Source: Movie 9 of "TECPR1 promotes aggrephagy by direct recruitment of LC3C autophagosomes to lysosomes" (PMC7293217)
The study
The authors ask how TECPR1, a lysosomal protein, and LC3C, an autophagosome protein of the ATG8 family, act in the autophagic clearance of protein aggregates, using HeLa cells and human neural stem cells.

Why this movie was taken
It is the altered-TECPR1 counterpart of a movie made with normal TECPR1. Living human neural stem cells (H9-derived) express GFP-TECPR1∆PH-2xFYVE (green), in which the lipid-binding PH domain is replaced by two FYVE domains that bind PtdIns(3)P, a design meant to direct TECPR1 to endosomes instead of lysosomes. They also express RFP-LC3C (red), a marker for LC3C autophagosomes. According to the text the cells were treated with puromycin to induce protein aggregates. Single panel, two-colour overlay; each frame is a 3D volume rebuilt from a z-stack. 30 frames; the printed clock runs from 00:00 to 09:40, most likely min:s, so about 20 s per frame. Scale bar 10 µm. White arrowheads mark green structures picked out by the authors.

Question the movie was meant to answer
How do the red LC3C structures and the green structures behave relative to each other over time?

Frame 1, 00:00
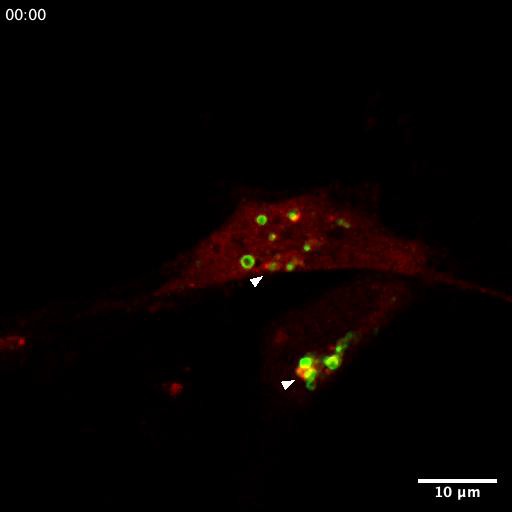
These human neural stem cells are being tested for whether relocating TECPR1 changes which organelle LC3C autophagosomes meet. In aggrephagy, autophagosomes enclose protein aggregates, here expected from puromycin-truncated polypeptides, and then fuse with lysosomes for degradation. Other work shows that TECPR1 sits on lysosomes, binds phosphoinositides through its PH domain, and interacts with ATG5–ATG12 and ATG8-family proteins, so it could tether autophagosomes there. Replacing the PH domain with two FYVE domains should move that tether to PtdIns(3)P-rich endosomes. If TECPR1 is enough to capture LC3C, autophagosomes should stay attached to those endosomes.

At the start, the fusion protein already coats discrete vesicles in two neighbouring cells. Several appear as hollow rings, the largest nearly 2 µm across, so it occupies the limiting membrane; these are probably endosomes, perhaps enlarged by the FYVE domains, though no endosomal marker confirms it. RFP-LC3C is partly diffuse in the cytosol of the spread cell, a soluble pool, and partly concentrated in puncta. Some puncta abut or overlap coated vesicles, notably in the marked cluster of the lower cell, while the largest isolated ring carries no obvious LC3C patch. One time point cannot separate tethering from crowding; lasting, shared movement would favour tethering.

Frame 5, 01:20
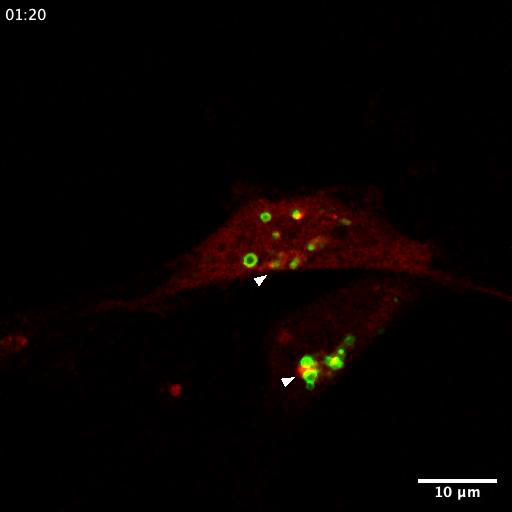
The LC3C structures stay docked to the TECPR1-coated vesicles for the full 80 seconds, which makes chance encounters less likely. In the spread cell, the uppermost coated vesicle keeps an LC3C patch on its side throughout, and the small, faint vesicle marked by the arrowhead keeps one on its outer side, about half a micrometre from the coat. In the lower cell an LC3C body remains wedged between two large coated vesicles even as that cluster shifts slightly. The patches remain lopsided instead of spreading around the rims, so these frames show docking without clear fusion.

Movement is small, mostly under a micrometre and partly shared by the whole upper cell, so it is weak evidence for co-transport. Motor-driven organelles in other cells can cover many micrometres in this time; these vesicles are probably anchored or hemmed in by neighbours. The fainter signals beside the arrowed vesicle reshuffle, but a companion 3D rotation of this cell at 00:00 shows several small vesicles there at other depths, so part of this is probably vesicles entering and leaving the displayed depth. The largest ring still gains no LC3C patch, so the coat alone does not guarantee capture; an LC3C structure must presumably also come within reach.

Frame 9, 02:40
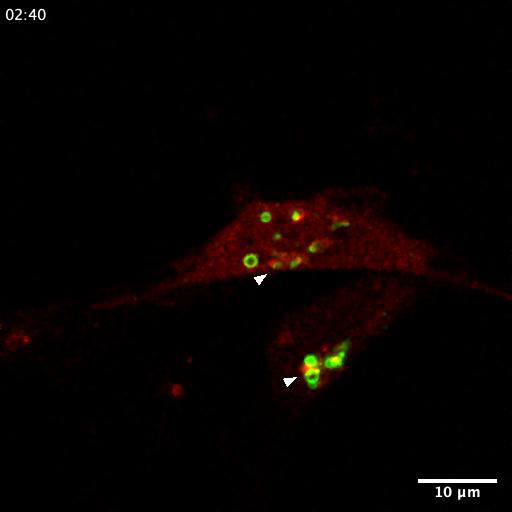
The LC3C structures remain docked on TECPR1-coated vesicles, extending the contact to 160 seconds. In the lower cell, the LC3C body still sits between the same two large vesicles as the cluster shifts slightly together. The uppermost and arrowed vesicles of the spread cell also keep LC3C to one side. Such stability favours tethering over passing collisions, though confinement remains possible: from about 02:00 an LC3C punctum without any visible coat also lingers between the two lower-cell vesicle groups. A coat at another depth could be hidden, but LC3C may not need TECPR1 to stay put here. The signals do not merge, so fusion is not evident.

The outlying ring beside the marked cluster and its smaller neighbour draw into a compact, tapering group in which the ring is no longer distinct; fusion, overlap or a change of depth would look similar. Along this cell's far edge, a small coated vesicle, probably the same one throughout, slides about 2 µm in 80 seconds without visible LC3C, so not all coated vesicles are immobile.

The elongated coated structure in the spread cell changes shape beside LC3C signal. A companion 3D rotation at 00:00 shows three round vesicles in a row there, so it is probably this row tilting through the displayed depth and not a tubule. The largest ring still lacks an LC3C patch.

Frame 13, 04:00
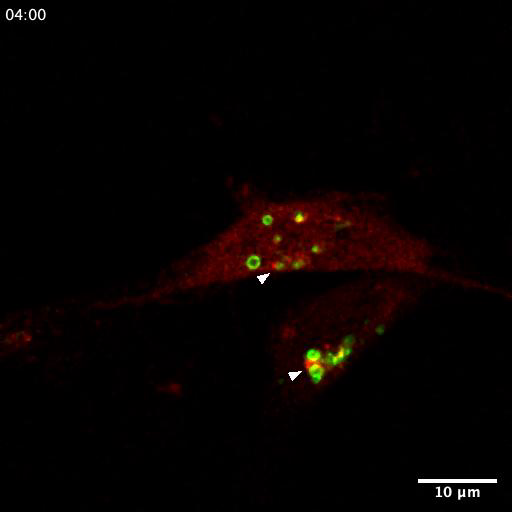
The LC3C body in the lower cell has now stayed lodged between the same coated vesicles for four minutes while the cluster shifts by about a micrometre, which further favours tethering. Its LC3C signal still concentrates at the contact and does not fill the vesicles, so this remains docking without evident fusion. The uncoated LC3C punctum between the two groups also stays nearby, however, so lasting proximity alone does not prove a TECPR1 tether.

In the neighbouring compact group the outlying ring becomes distinct again at 03:40, nearly touching the marked cluster, and by 04:00 the group appears as a chain of partly separate coated vesicles with LC3C signal still threaded among them. Its earlier compaction was therefore probably clustering or overlap, not fusion. A small coated vesicle, only faintly and intermittently seen before, also becomes clearer along this cell's far edge from about 03:40, without obvious LC3C; it may have moved into the displayed depth or gained more TECPR1 fusion protein.

In the spread cell, the patch beside the uppermost docked vesicle overlaps its coat more fully from about 03:00, which could be closer apposition or simply rotation. The arrowed vesicle keeps LC3C on its outer side. The largest ring still has no partner.

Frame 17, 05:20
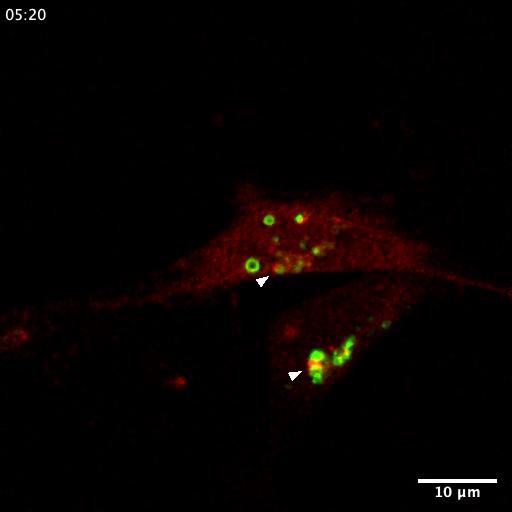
The LC3C-bearing vesicle groups in the lower cell draw close and then part slightly, and each keeps its own LC3C partners. Coated membranes nearly bridge the marked cluster and the neighbouring chain at 04:40–05:00, about half a micrometre apart; by 05:20 the gap is about 1 µm, no wider than in the first two minutes, so this is not yet a net separation. The LC3C body remains between its two large vesicles, now more like a band across their contact, while LC3C signal stays within the chain. The uncoated LC3C punctum between the groups also keeps its place and drifts along with the marked cluster. Shared drift therefore does not single out a TECPR1 tether, because crowding or a common cytoskeletal scaffold could hold all of these organelles.

In the spread cell, the LC3C patch on the uppermost docked vesicle lies clearly to one side again at 05:20, so its fuller overlap at 04:00 was probably rotation or a brief closer apposition, not fusion. Another coated vesicle again shows a trailing mass of mixed TECPR1 and LC3C signal, strongest at 05:00; this mass was present intermittently from the first minute, and a companion 3D rotation at 00:00 shows several coated vesicles there, so it probably reflects depth more than new clustering. The largest ring still has no LC3C patch.

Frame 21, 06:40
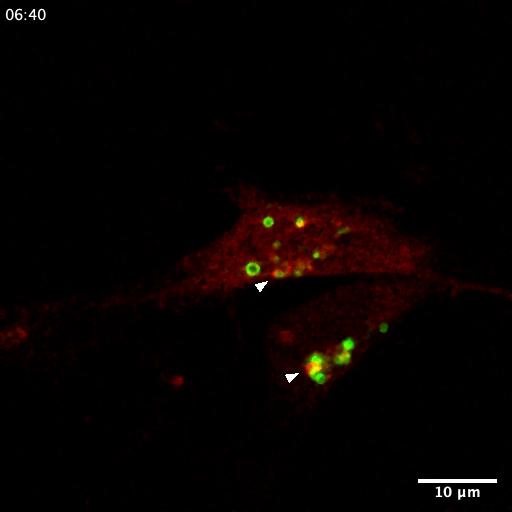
The LC3C body in the lower cell keeps its contact through a local rearrangement, so docking now spans six minutes forty seconds. The lowest coated vesicle of the marked cluster, drawn into a narrow tail around 05:40–06:00, becomes a rounder vesicle displaced to one side by 06:20–06:40, while LC3C stays between its neighbours. The individual rims are harder to resolve at 06:40, but LC3C and TECPR1 overlap no more than they did in the first minutes, so fusion is still not shown. The neighbouring chain resolves into a round end vesicle with little LC3C and a partner that retains it, suggesting that LC3C binds at particular sites. The two groups do move apart now: the gap between their coats widens from about 1 µm at 05:20 to about 1.6 µm by 06:00, then holds, and each group keeps its LC3C. The uncoated LC3C punctum between them fades after 06:00, perhaps by leaving the displayed depth.

In the spread cell, the uppermost docked vesicle's LC3C patch swings from its side to partly below it without detaching, probably by rolling as a tethered pair. From 05:40 the elongated coated structure, probably the row of small vesicles, becomes clear again near an LC3C spot. The arrowed vesicle keeps LC3C on its outer side. The largest ring remains unpartnered.

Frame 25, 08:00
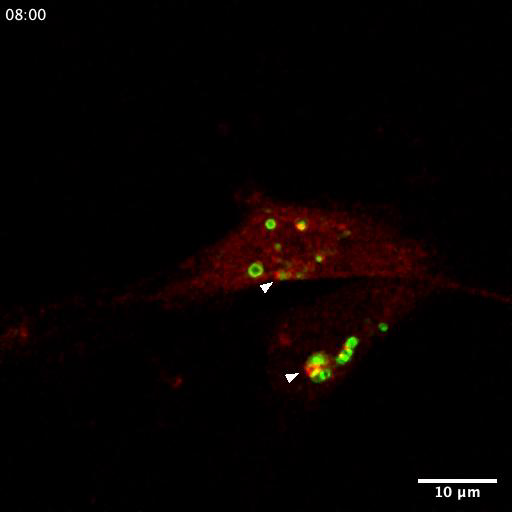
The LC3C body in the lower cell stays docked for eight minutes without merging. By 07:20 LC3C is a distinct wedge between the upper coated vesicle and those below, and by 08:00 LC3C and TECPR1 coincide less closely across the cluster than at the start, the opposite of what mixing of the two membranes should give. The vesicle that had swung aside settles against a neighbouring ring by 07:00, and the two stay paired.

The nearby chain straightens by 07:40 into a row of coated vesicles, with LC3C concentrated where they meet. LC3C membranes may therefore be held by TECPR1 on two vesicles at once, strengthening attachment and clustering the vesicles, although overlapping signals at contacts could exaggerate this. The coated vesicle at this cell's far edge has kept brightening and still carries no obvious LC3C.

In the spread cell, the uppermost docked vesicle's LC3C patch weakens briefly at 07:00, then returns and lies on its lower side, consistent with rolling while tethered. The elongated structure, probably a row of small vesicles, fades beside LC3C signal, perhaps by leaving the displayed depth. The arrowed vesicle keeps LC3C on its outer side. The largest ring remains without LC3C.

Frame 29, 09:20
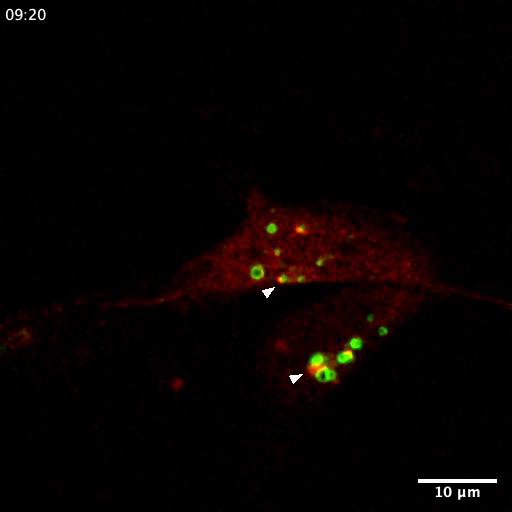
The LC3C structures are still docked on TECPR1-coated vesicles after nine minutes twenty seconds, with no lasting merger. In the lower cell, the LC3C wedge stays between the same coated vesicles. In the neighbouring chain, a narrow gap shows between the end vesicle's coat and its partner's at 09:20, with LC3C strongest on the partner, on the side facing the contact. A shift this small does not show whether LC3C bridges the two vesicles. A second small coated vesicle becomes clearer near this cell's far edge, again without obvious LC3C.

In the spread cell, the arrowed vesicle sharpens and brightens from 08:40, and its LC3C patch stands out on the outer side, where it has been throughout; the pair has probably come into the displayed depth. The uppermost docked vesicle changes most: from 08:20 its TECPR1 signal falls to little more than half its 08:00 level, while its LC3C patch stays as bright. The vesicle may be rolling behind its partner or out of depth, or may be losing TECPR1; its LC3C is not lost with it. The largest ring never gains a patch.

Retargeted TECPR1 thus probably holds LC3C at endosomes, which could divert autophagosomes from lysosomes. Without a lysosomal marker or a measure of aggregate clearance, this movie cannot show that consequence.

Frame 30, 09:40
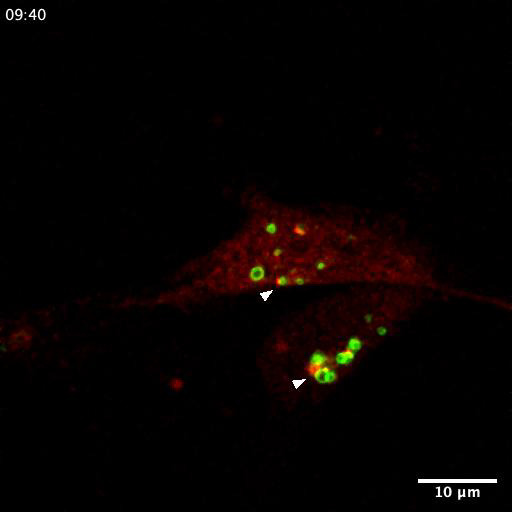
The docked pairs all persist through this last 20 seconds, so contact in the main lower-cell cluster has lasted the full nine minutes forty seconds. Its LC3C wedge still sits between the same coated vesicles, and the arrowed vesicle in the spread cell keeps LC3C on its outer side, as it has since 00:00. That cell's uppermost LC3C patch becomes a slanted band below a TECPR1 coat that stays dim, probably another small turn of the pair.

In the chain, LC3C again reaches the junction with the end vesicle, and the centres of the two vesicles stay about 1.6 µm apart. A two-vesicle bridge therefore remains possible.

Elsewhere in the spread cell, a coated vesicle loses its faint tail and looks round. The tail lay where a companion 3D rotation at 00:00 shows a group of neighbouring vesicles, so it probably left the displayed depth, though retraction of a tubule is possible. The largest ring ends without an LC3C patch. The movie thus supports long-lived, selective docking without visible fusion, though confinement is not excluded.

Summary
TECPR1 normally sits on lysosomes and, in other work, helps capture LC3C autophagosomes carrying protein aggregates. Here its PH domain is replaced by two FYVE domains, which should move it to PtdIns(3)P-rich endosomes. From 00:00 the fusion protein coats discrete vesicles in two neural stem cells, several visible as hollow rings, and LC3C bodies already abut some of them. In the lower cell, an LC3C body stays wedged between coated vesicles until 09:40, while the lowest vesicle swings aside (05:40–06:40) and settles against a neighbouring ring by 07:00. The adjacent group compacts by 02:40, nearly touches the main cluster at 03:40, parts to about 1.6 µm by 06:00 and straightens by 07:40, always keeping LC3C. In the spread cell, the arrowed vesicle keeps LC3C on its outer side throughout, and the uppermost vesicle keeps its patch, apart from a brief weakening at 07:00, even as its TECPR1 signal falls to about half after 08:00. The overlap of LC3C and TECPR1 in the marked cluster shows no sustained rise, so lasting fusion is not evident.

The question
LC3C structures remain beside, or partly overlapping, particular TECPR1-coated vesicles and move with them through small shifts and rearrangements. The marked lower-cell cluster shows this best at 00:00, 02:40, 05:20, 08:00 and 09:40; the arrowed and uppermost vesicles of the spread cell support it. Contact is selective, because the largest ring never gains an LC3C patch. The movie answers clearly that many associations persist for nearly ten minutes, but only partly whether TECPR1 tethers them: movement is small, contacts predate the recording, and an LC3C punctum without a visible coat also stays near the lower-cell groups from about 02:00 to 06:00. LC3C also localizes to peripheral endosomes in HeLa cells in other work (PMC9250516), so some contact might not need retargeted TECPR1. In the companion movie with normal TECPR1, the share of bright LC3C area overlapping TECPR1 rises from about 30% to nearly all by 19:20, but it is still about 30% at 09:40. That contrast fits loss of fusion with the altered protein, yet this recording stops before most of the control's merging, in one field per condition. It cannot establish endosomal identity, diversion from lysosomes or failed aggregate clearance.

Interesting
1. Two large coated rings in the spread cell, and vesicles at the lower cell's far edge, lack obvious LC3C. Capture may need a chance encounter, a further factor or a particular endosome type. I am confident of the absence, unsure of the cause. Rab5, Rab7 and ATG5–ATG12 labelling, plus longer tracking, would test this.

2. LC3C often concentrates where coated vesicles meet, notably in the wedge throughout and in the chain at 08:00 and 09:40. One autophagosome might hold two endosomes together. Confidence is low to moderate, since overlapping signals could mimic a bridge. Correlative electron microscopy and a TECPR1 mutant unable to bind LC3C would test it.

3. The uppermost docked vesicle of the spread cell loses about half its TECPR1 signal between 08:00 and 09:40, while its LC3C patch stays bright. It may be rolling out of the displayed depth, or TECPR1 may be leaving the membrane as PtdIns(3)P is turned over. Confidence is low, because a companion 3D rotation at 00:00 shows many vesicles that these frames miss. Full-depth imaging with a separate PtdIns(3)P probe would decide.

